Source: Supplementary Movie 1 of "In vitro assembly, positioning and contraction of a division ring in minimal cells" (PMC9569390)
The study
The authors put purified or cell-free expressed E. coli division proteins (the MinCDE positioning system, FtsZ and FtsA) inside cell-sized lipid vesicles, to test what a minimal division machinery can do there. There are no living cells.

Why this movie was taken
It is part of the tests of the Min system alone, without FtsZ, in a solution crowded with large inert molecules. Vesicles (POPC:POPG 7:3) contain purified 3 µM His-MinD, 3 µM MinE-His, 0.5 µM mScarlet-I-MinC, 2.5 mM ATP and 100 g/L Ficoll70 as crowder. Only MinC is fluorescent (magenta, mScarlet-I); MinD, MinE and the membrane carry no label of their own. Single panel, confocal; whether it is one optical plane or a projection is not stated. The printed clock is mm:ss and runs from 00:00 to 19:50, about 10 s per frame over 120 frames. Imaging began at least 10 min after vesicle preparation. Scale bar given as 5 µm.

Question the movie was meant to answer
How is the MinC signal distributed between the vesicle interior and the membrane under crowding, does this change over time, and does it differ between vesicles?

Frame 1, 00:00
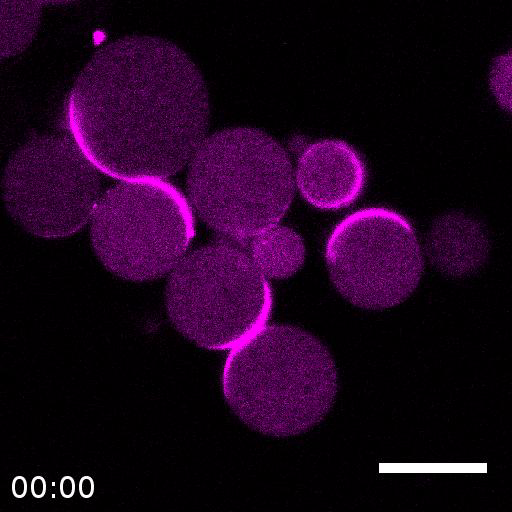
Each lipid vesicle is a sealed reaction compartment, about 2.3 to 6.5 µm across, holding MinD, MinE, MinC, ATP and an inert crowder. From other work, ATP-bound MinD dimerises and binds anionic membrane cooperatively, recruiting more MinD as well as MinC and MinE. MinE then stimulates ATP hydrolysis, so MinD leaves and must exchange nucleotide before rebinding. This cycle sustains pole-to-pole oscillation in *E. coli*, and pulsing, pole-to-pole or circling waves in vesicles (PMC11607352). MinC is not needed for the patterning (PMC9177070); it rides on MinD, so mScarlet-I-MinC reports indirectly where MinD is bound. The movie asks how MinC divides between lumen and membrane under crowding.

The system has already broken symmetry in several vesicles, as expected at least 10 min after preparation. There MinC forms a sharp membrane crescent over roughly a quarter to a third of the outline, while the remaining membrane is nearly bare and the lumen keeps a dim, even pool. One small vesicle instead carries MinC around almost its whole rim, stronger on one side. Others show lumenal MinC with little or no rim, either because they are in an unbound phase, differ in protein content, or have a patch outside the focal plane. Some crescents adjoin vesicle contacts, perhaps by chance. One frame cannot tell moving waves from static caps.

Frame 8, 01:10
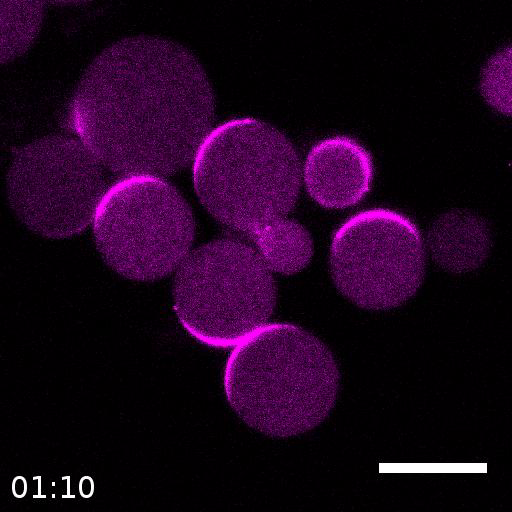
The Min cycle is running, and neighbouring vesicles show different modes of it. In the lowest vesicle MinC fades from one flank, then appears in turn at the bottom, the far flank and the top before returning to its starting side after about 70 s. This fits a circling wave. MinC nearly disappears twice while the lumen stays equally bright, so the wave probably leaves the focal plane rather than detaching. The central vesicle, nearly bare at first, gains MinC on one side, loses it, then gains it on the opposite side, much like pole-to-pole oscillation. Its bare rim was therefore a phase, not an inability to bind.

The largest vesicle pulses: its flank crescent weakens, returns at 00:30–00:40 and shrinks again, and its lumen dims by about 10–15% each time MinC binds, roughly every 30 s.

Two other crescents creep around the membrane in opposite senses, so shared flow or drift cannot explain both; probably MinD binds at the leading edge while MinE releases it behind. The isolated vesicle's cap stays put and the small one keeps its nearly complete rim. Differences in encapsulated MinD:MinE ratio could explain this variety. Crescents move away from contacts, so contacts do not anchor them all.

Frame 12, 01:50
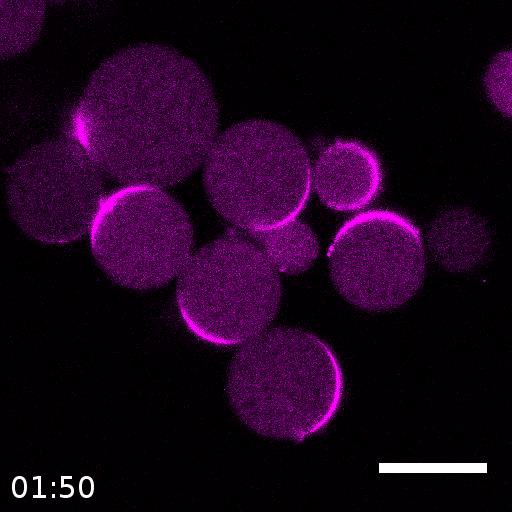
The central and lowest vesicles run a fast Min cycle, while their neighbours hold slowly creeping MinC patches. In the central vesicle MinC leaves one side by 01:30, the rim stays nearly bare at 01:40, and by 01:50 MinC lines the opposite side. This looks like pole-to-pole switching, with MinE stripping MinD from the old site and MinD rebinding across the vesicle after nucleotide exchange. However, the lumen does not brighten while the rim is bare, so most MinC probably stays bound and passes over membrane outside the focal plane, as in a tilted circling wave.

The lowest vesicle again nearly empties its rim at 01:30, also without a brighter lumen, then MinC returns at the bottom and far flank, in the same rotational sense as before. Its touching neighbour's crescent creeps the opposite way, so the two compartments appear uncoupled. The isolated vesicle's cap stays put.

The small vesicle does not keep its complete rim: MinC thins on one side and persists on the other, so it too is becoming polarised, at least for now.

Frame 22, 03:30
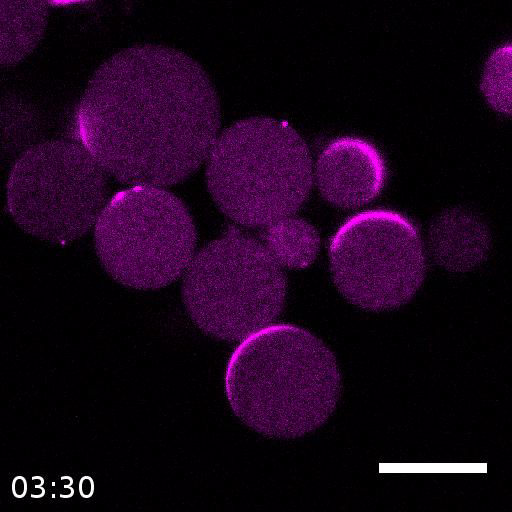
The Min cycle keeps regular time in two vesicles, while two slower ones lose most or all of their MinC from the focal plane. In the lowest vesicle MinC circles in the same sense, returning to the same flank from 01:50 to 03:00 and to the opposite upper side from 02:20 to 03:30. The period therefore holds near 70 s, suggesting that ATP is not yet limiting. The central vesicle switches sides again: MinC leaves one side by 02:20, occupies the opposite side around 03:00 and is gone by 03:30.

The lowest vesicle's touching neighbour loses its crescent between 02:10 and 02:40 and its visible rim then stays nearly bare. Its lumen brightens by only about 5%, little for the loss of a large crescent, so much of its MinC is probably still bound outside the focal plane. The lumen then starts to swing by about 10%, dimming near 03:00 and 03:30, which suggests that binding and release are turning periodic. Another slow crescent persists until 03:10, then shrinks to small remnants by 03:30, again over a lumen only about 5% brighter. Partial MinE-driven release combined with movement out of focus would fit both.

The isolated vesicle keeps its cap, and the small vesicle now holds a one-sided cap, so its polarisation persists.

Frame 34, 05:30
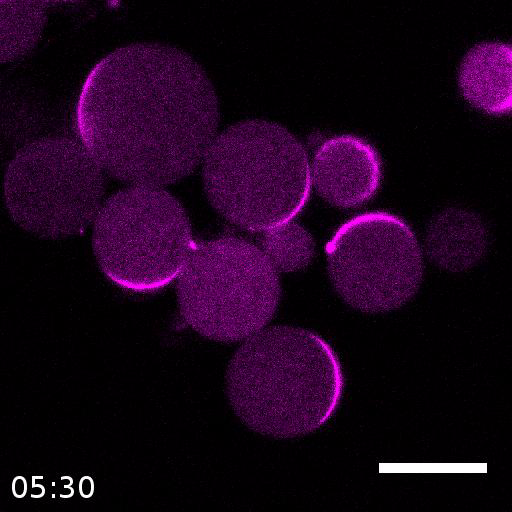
A Min patch can leave the visible rim and return without having been released in bulk. The slow vesicle, reduced to remnants at 03:30, is almost bare at 03:50, then carries a strong crescent on a different flank by 04:10, which creeps to the bottom by 05:30. It now creeps opposite to its direction in the first two minutes. Its lumen changes by only a few percent, so most of its MinC probably stayed on membrane outside the focal plane.

The lowest vesicle's touching neighbour is changing mode. Its rim stays nearly bare while its lumen dims and brightens about every 40 s with growing amplitude, so MinC is probably binding and leaving a patch out of view. At 05:20 the lumen brightens sharply, to about a third above its level when the crescent was visible, and stays bright at 05:30. Probably MinE has now cleared almost all the bound MinD.

In the lowest vesicle MinC keeps circling in the same sense, with a period still 70–75 s. The central vesicle alternates sides at 03:50, 04:50 and 05:30 with bare phases between, a period near 100 s. The largest vesicle's lumen dims about every 30 s, although only a faint flank patch is visible until a clear crescent appears at 05:20. The isolated cap holds, while the small vesicle's cap spreads more thinly around the rim.

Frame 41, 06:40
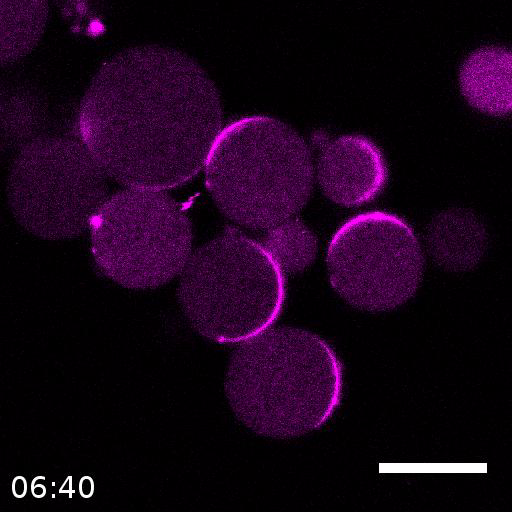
In the lowest vesicle's touching neighbour, the Min cycle now moves MinC between lumen and membrane in bulk. MinC lines its entire rim at 05:50 while the lumen dims to about half. By 06:00 the rim is bare and the lumen bright again, and at 06:40 MinC covers about half the rim over a dim lumen. This reciprocal change favours real binding and release over movement out of focus, with up to about half of the MinC bound at each pulse. Cooperative MinD binding probably gathers the soluble MinC, then MinE-driven hydrolysis clears the membrane within about 10 s. The growing lumen swings have thus become full pulses, a change from the travelling crescent with which this vesicle began.

The largest vesicle also cycles fast: MinC switches to the opposite side at 05:40–05:50, returns by 06:00, and re-emerges faintly low on the opposite side by 06:40. The central vesicle switches sides again, and the lowest completes another circuit in 70–75 s. The slow vesicle's crescent creeps up one flank and thins almost to nothing by 06:30 while its lumen stays equally bright, so it has probably slipped largely out of focus. The isolated and small vesicles keep polarised caps.

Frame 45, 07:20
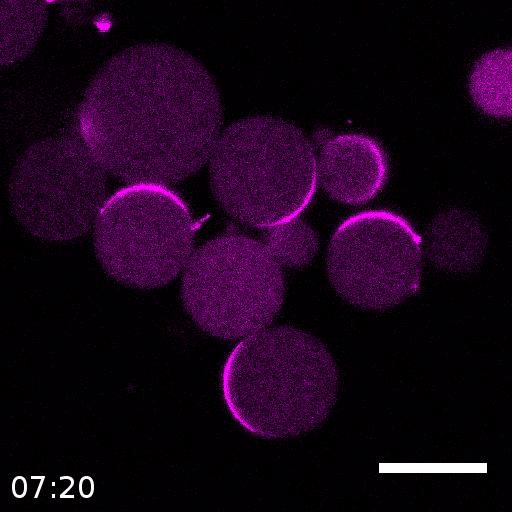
Two touching vesicles show the Min cycle's travelling and release modes side by side. In the lowest vesicle, membrane-bound MinC runs continuously from one flank over the top to the other in about 40 s, same sense as before. It thins on the way but stays visible, supporting a circling wave on this pass. Probably MinD binds ahead while MinE releases it behind.

Its neighbour's crescent weakens by 06:50 and is gone by 07:00, as the lumen brightens, again indicating bulk release. The rim stays bare through 07:20 although the wave crosses the contact, further evidence that the compartments are uncoupled; released MinD may still be exchanging nucleotide.

In the slow vesicle MinC regathers on an upper flank at 06:50 and strengthens over the top. It lies further along in the same sense of travel, and the lumen barely changed during the gap, so the same patch probably carried on partly out of focus rather than nucleating anew. The central vesicle switches sides after a bare phase of 10–20 s. The largest vesicle's MinC extends up one flank around 07:00, then recedes to a faint patch. The isolated and small vesicles keep their caps.

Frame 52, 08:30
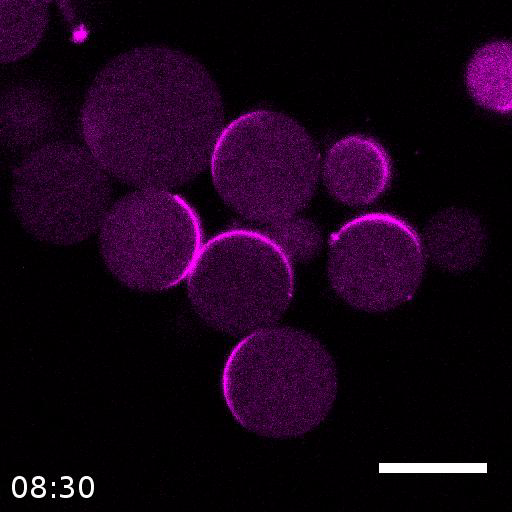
The pulsing neighbour of the lowest vesicle now shows a repeating Min cycle. MinC lines nearly all its rim by 07:30, narrows to one side by 07:40, is gone by 07:50 as the lumen brightens, and returns over the upper half at 08:30 as the lumen dims. With the earlier pulses, binding recurs every 50–60 s. Binding appears within about 10 s after a longer bare phase, consistent with cooperative MinD recruitment once enough MinD has reloaded ATP. Its re-entry sites differ, so the membrane probably has no fixed docking site.

The lowest vesicle completes another circuit in about 75 s, with only a trace of MinC at the bottom at 07:40. The slow vesicle's crescent moves the opposite way, only about a quarter turn in that time, without dropping out. The central vesicle switches sides through a bare phase at 08:00, its lumen no brighter. The largest vesicle's MinC flares along its flank and top at 08:00 as the lumen dims, then retreats by 08:10, resembling its brief 07:00 extension. The isolated and small caps persist.

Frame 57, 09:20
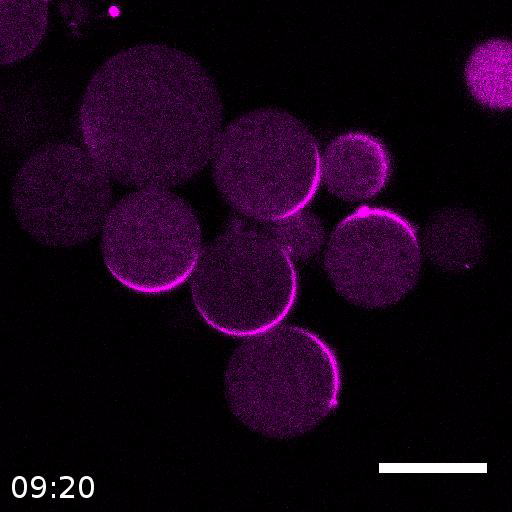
The pulsing neighbour of the lowest vesicle goes through one full Min cycle of release, recovery and rebinding, with fast and slow phases. MinC leaves the upper half of the membrane by 08:40 as the lumen brightens, stays soluble through 09:10, then lines the bottom and one flank at 09:20 over a dim lumen. Release and binding each take about 10 s or less, whereas recovery takes 30–40 s. Probably MinD nucleotide exchange and early nucleation set that wait before cooperative recruitment takes over.

The largest vesicle pulses too: MinC covers one flank at 08:50 over a dimmer lumen, fades at 09:00 and is gone by 09:10. Flares on this flank recur every 50–60 s (07:00, 08:00, 08:50), but the lumen also dims between them, and again at 09:20 with almost no visible rim. Binding therefore recurs about every 27 s, with every second pulse probably elsewhere on the membrane and partly out of focus.

The lowest vesicle's wave passes continuously beneath to the opposite flank, while the slow vesicle's crescent makes a counter-rotating quarter turn. The central vesicle switches sides without a clear change in its lumen. The isolated and small caps hold.

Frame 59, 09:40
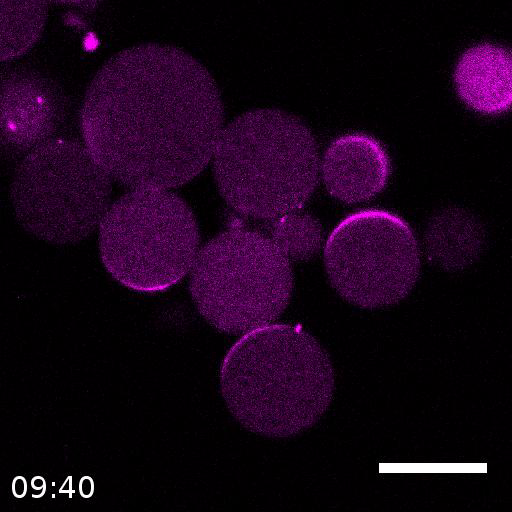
Release dominates this interval in two vesicles, while the lowest keeps its wave moving. In that vesicle's pulsing neighbour, most of the rim clears by 09:30 as the lumen brightens, leaving at most a short remnant at the contact, and the rim is bare at 09:40. A bound phase of only 10–20 s suggests that MinE soon overtakes MinD recruitment once a dense patch has formed.

The slow vesicle shows a gentler loss: its crescent weakens and shrinks from both ends without advancing, while the lumen brightens by about a tenth, which favours net detachment over travel. The central vesicle's patch fades through 09:30 to a bare phase, but its lumen does not brighten, so its MinC has probably moved onto membrane outside the focal plane. By contrast, the lowest vesicle's MinC crosses from one flank over the top to the other, dimming on arrival.

The isolated vesicle's cap is not strictly fixed: it shifts along the membrane in the same sense as the lowest vesicle's wave, although vesicle rotation could contribute. The small vesicle's cap holds.

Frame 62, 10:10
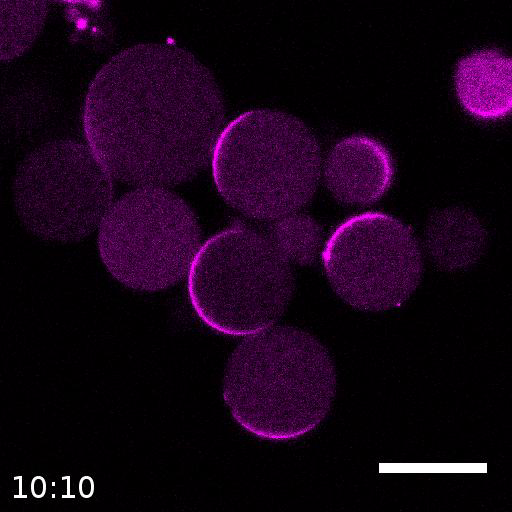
Binding now dominates, as two vesicles regain a membrane patch. In the lowest vesicle's pulsing neighbour, MinC stays soluble through 10:00, then lines about half the rim at 10:10 over a sharply dimmer lumen. This comes 50 s after the last binding, again a wait of about 30 s and then abrupt uptake, as expected if MinD recruits MinD cooperatively. In the central vesicle MinC appears more gradually, on one flank at 10:00 and stronger by 10:10, without dimming the lumen, so it probably arrives from membrane out of view.

The lowest vesicle's wave passes continuously from the contact down one flank to the bottom, so it keeps travelling while its neighbour pulses. The slow vesicle's crescent advances the opposite way while fading and is gone by 10:10, with the lumen still slightly brighter.

The largest vesicle binds MinC faintly on one side at 09:50, clears by 10:00, and binds on the other at 10:10, so its pulses can alternate sides. The isolated cap creeps on in the same sense; the small cap holds.

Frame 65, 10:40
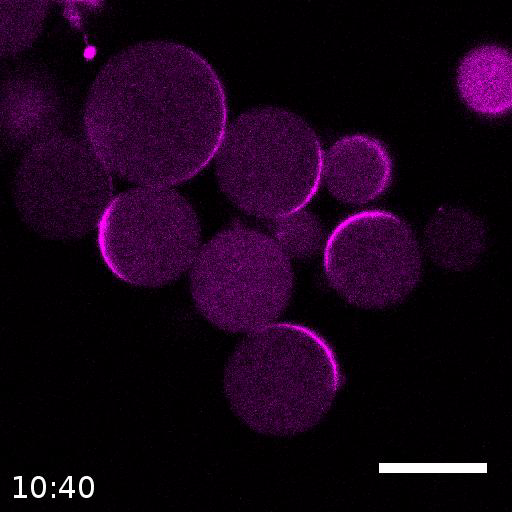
The Min cycle redistributes MinC differently in each compartment. In the lowest vesicle's pulsing neighbour, membrane MinC thins along its length by 10:20 and is gone by 10:30 as the lumen brightens. It fades in place rather than travelling, so MinE is probably stripping MinD across the whole patch at once.

The slow vesicle restarts a third time: a thin crescent forms low on one flank at 10:20, then strengthens and extends up it over a dimming lumen, suggesting that cooperative recruitment builds gradually here. The lowest vesicle's wave meanwhile passes from the bottom, up the flank to the top, faint at 10:20 but never lost.

The central vesicle switches poles through about 20 s of bare rim. The largest vesicle also switches again, clearing its faint patch by 10:20 and binding strongly opposite by 10:40, so successive alternation now makes an uneven pole-to-pole oscillation likely. The isolated and small caps hold, the small one weaker by 10:40.

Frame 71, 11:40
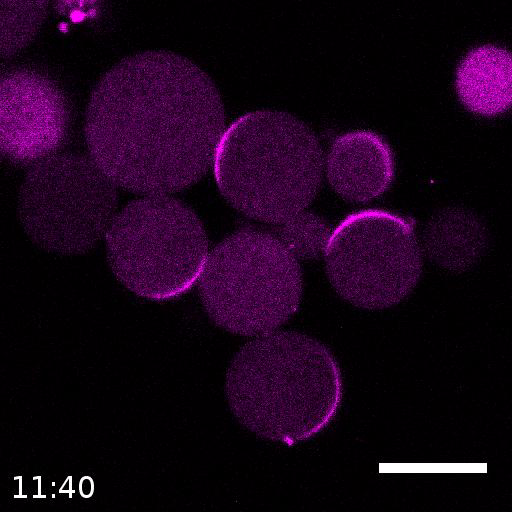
The Min cycle keeps its rhythm in each vesicle, but the slow one has reversed direction. Since reforming low on one flank, the slow vesicle's MinC has passed under the bottom to the other flank, in the same sense as the lowest vesicle's wave. From about 04:00 to 10:00 its crescent had counter-rotated, whereas in the first two minutes it crept in the present sense, so this is its second reversal. Direction is therefore not fixed by the compartment; probably symmetry can be broken anew whenever the patch becomes weak. Its crescent weakens around 11:20–11:30 over a brighter lumen, but is not lost.

The largest vesicle binds MinC on one side, clears it, binds opposite at 11:00, clears by 11:10 and returns to the first side by 11:30, supporting pole-to-pole oscillation with a period near 50 s.

The pulsing neighbour binds MinC abruptly at 11:00, 50 s after its last pulse, then releases it by 11:20 as the lumen brightens. The central vesicle again switches sides through a nearly bare phase, and the lowest completes almost a full circuit. The isolated cap drifts slightly back; the small cap holds.

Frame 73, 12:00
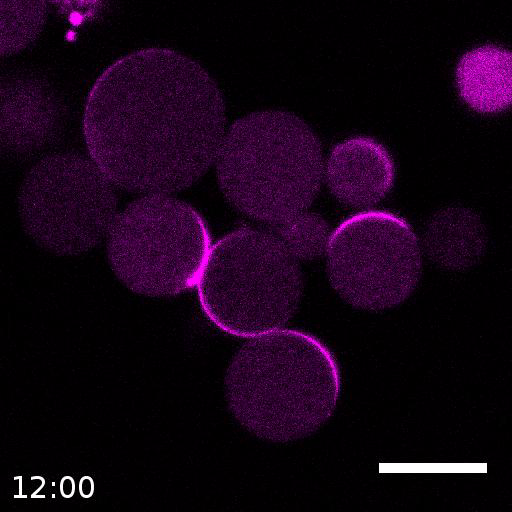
Binding and release occur at the same time in different compartments, so each vesicle keeps its own Min clock. In the lowest vesicle's pulsing neighbour, MinC stays soluble with at most a faint rim at 11:50, then lines about half the membrane by 12:00 as the lumen dims. This comes 60 s after its last pulse, fitting a slow MinD reload followed by rapid cooperative uptake. The largest vesicle likewise goes from bare to a thin patch along one flank over a dimmer lumen. The central vesicle does the reverse: its patch fades in place and is gone by 12:00.

The slow vesicle's crescent keeps its reversed direction, moving up the flank beside the pulsing vesicle, while the lowest vesicle's wave reaches the top. The very bright contact probably combines two MinC-coated membranes and a bright particle lodged in the cleft, so it need not mean coupling or local enrichment. The isolated and small caps hold.

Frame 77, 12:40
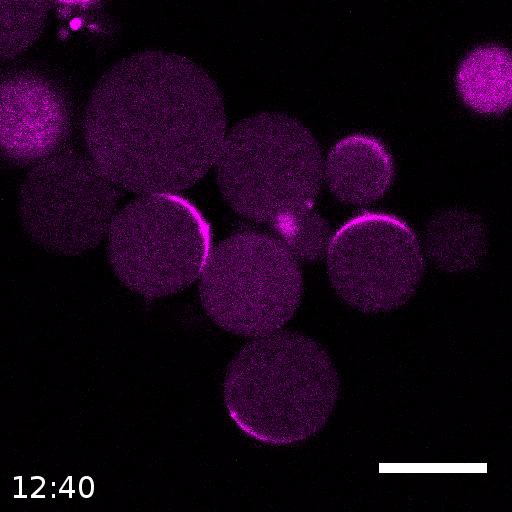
The lowest vesicle's wave becomes briefly faint without leaving its Min cycle. MinC lining the top and one flank at 12:00 has almost gone by 12:10, reappears on the opposite flank by 12:20 and moves to the bottom by 12:40, keeping its rotational sense. Its lumen stays equally bright, so MinC was probably not released but passed outside the focal plane or spread thinly.

The pulsing neighbour does release MinC by 12:10, with a much brighter lumen, and keeps it soluble through 12:40. The slow vesicle's crescent remains beside it and creeps on over the top, so the bright contact was indeed two coated membranes plus a particle, and neighbouring release does not dislodge MinC.

The largest vesicle clears one flank, then binds faintly opposite only at 12:30, again a brief alternating pulse. The central vesicle loads by 12:10, strengthens, and is bare by 12:40. The isolated and small caps hold. The blurred vesicle at the edge of the field is dim at 12:10–12:20 and bright at 12:30–12:40, as it was bright at 11:30–11:40. This one-minute rhythm suggests a Min patch recurring on membrane near the focal plane rather than simple drift into focus.

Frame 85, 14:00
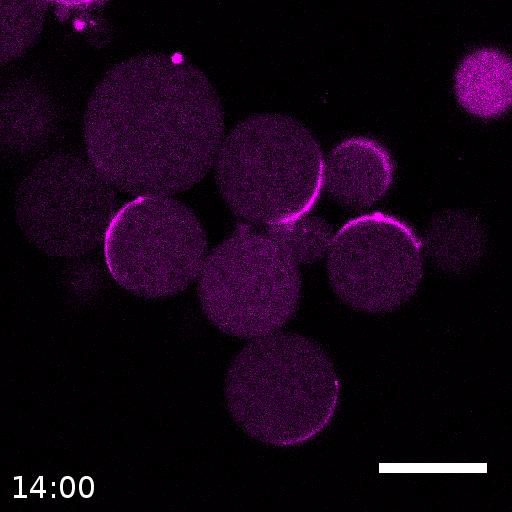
The Min cycle keeps turning over, and the slow vesicle now shows that its reversed wave can last. Its crescent moves from beside the pulsing vesicle, over the top to the far flank, without dropping out. This completes most of a circuit since about 10:40, a period near 220 s against about 75 s in the lowest vesicle. MinD recruitment and MinE release are thus probably better balanced here than when its crescent faded.

The lowest vesicle completes a circuit but thins near the top at 13:20, much as at 12:10 and again without a brighter lumen. Its pulsing neighbour binds MinC at 12:50 and 13:40, each time as the lumen dims; a remnant of the second pulse persists at 13:50, with soluble phases between. The central vesicle switches sides through a bare phase. The largest pulses on one flank at 12:50 and 13:50, with only a faint opposite rim between.

The blurred edge vesicle dims, brightens at 13:30–13:40 and dims again, one minute after its last brightening, so MinC is probably cycling on membrane near the focal plane. The isolated and small caps hold.

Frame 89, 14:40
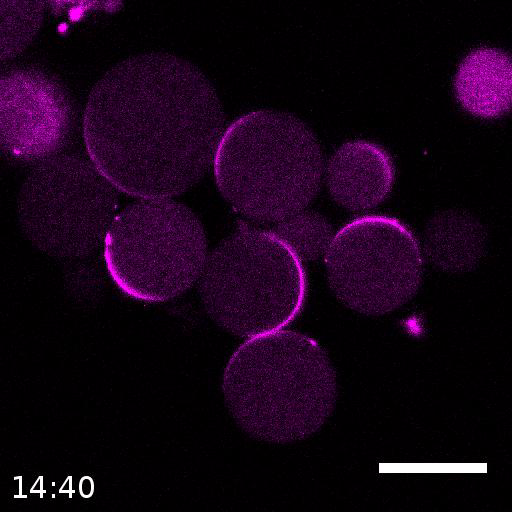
The Min cycle runs as two travelling waves while other compartments switch between binding and release. In the slow vesicle, membrane MinC keeps its reversed direction, moving down the far flank to the bottom without dropping out, so recruitment and release remain balanced there. The lowest vesicle's wave passes from lower flank over the top, this time without a gap, so thinning near the top is not a fixed feature of that membrane.

The pulsing neighbour stays soluble through 14:20, then binds MinC along one flank at 14:30 and strengthens by 14:40 as its lumen dims. The wave reaches the contact as it does so, but earlier crossings triggered nothing, so this is probably coincidence.

The central vesicle switches sides after about 20 s bare. The largest binds MinC at 14:10, clears it by 14:30 and rebinds on much the same flank at 14:40. Its lumen is bright at 14:30, so no opposite pulse seems to have been hidden out of focus and its alternation is not strict. The edge vesicle brightens again after a minute, supporting repeated membrane binding. The isolated and small caps hold.

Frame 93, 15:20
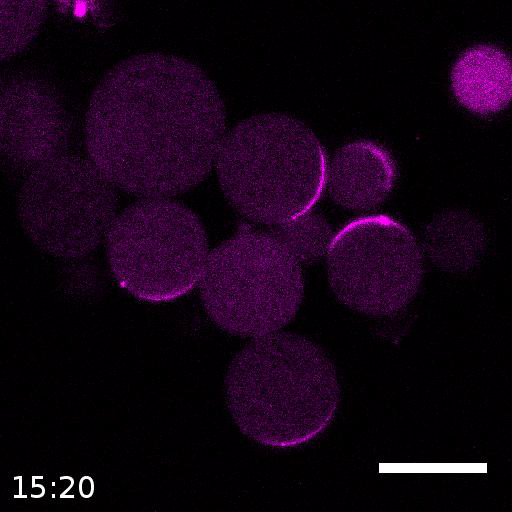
The Min cycle clears and reloads membranes in some vesicles while the wave in the lowest keeps circling. Its pulsing neighbour loses the whole crescent between 14:40 and 14:50 as its lumen brightens, then stays soluble through 15:20. This again fits abrupt MinE-driven stripping followed by slow MinD recovery. The lowest vesicle's MinC crosses from the contact down one flank and under the bottom without a gap, undisturbed by that release.

The slow vesicle's crescent advances under the bottom but is clearly weaker by 15:10–15:20 over a slightly brighter lumen, so release is probably starting to outpace recruitment, as it did around 09:40–10:10.

The central vesicle switches sides after about 20 s nearly bare. The largest binds MinC on the same flank at 15:10 and clears it within 10 s. With 14:10 and 14:40, that makes three same-side pulses about 30 s apart. Its lumen dims with each pulse and stays bright between them, so opposite binding was not simply hidden, and strict pole-to-pole oscillation does not hold here. The edge vesicle dims; the isolated cap creeps slightly, and the small cap holds.

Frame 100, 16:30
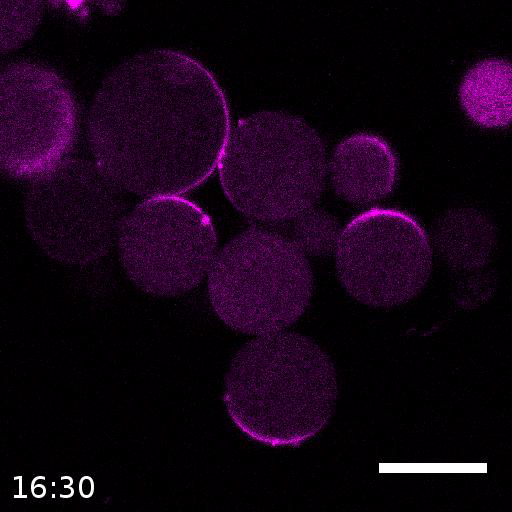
The Min cycle recovers in the slow vesicle instead of failing. Its weak crescent passes from the bottom to the flank beside the pulsing vesicle, is strong again by 15:40 and reaches the top by 16:30. The fading I read as the start of another loss was temporary, probably because MinD recruitment caught up with MinE-driven release.

The largest vesicle binds MinC along one flank at 16:00, is bare at 16:10–16:20, then lines the opposite flank at 16:30 over a dimmer lumen. This again favours pole-to-pole oscillation, though its alternation is irregular. The edge vesicle brightens at 15:30–15:40 and again at 16:30, now with a visible rim crescent, so membrane binding really does contribute there.

The pulsing neighbour binds MinC at 15:30 and 16:20, clearing within about 10 s each time, while the lowest vesicle's wave completes a circuit in about 75 s. The central vesicle switches sides through a bare phase. The isolated and small caps persist.

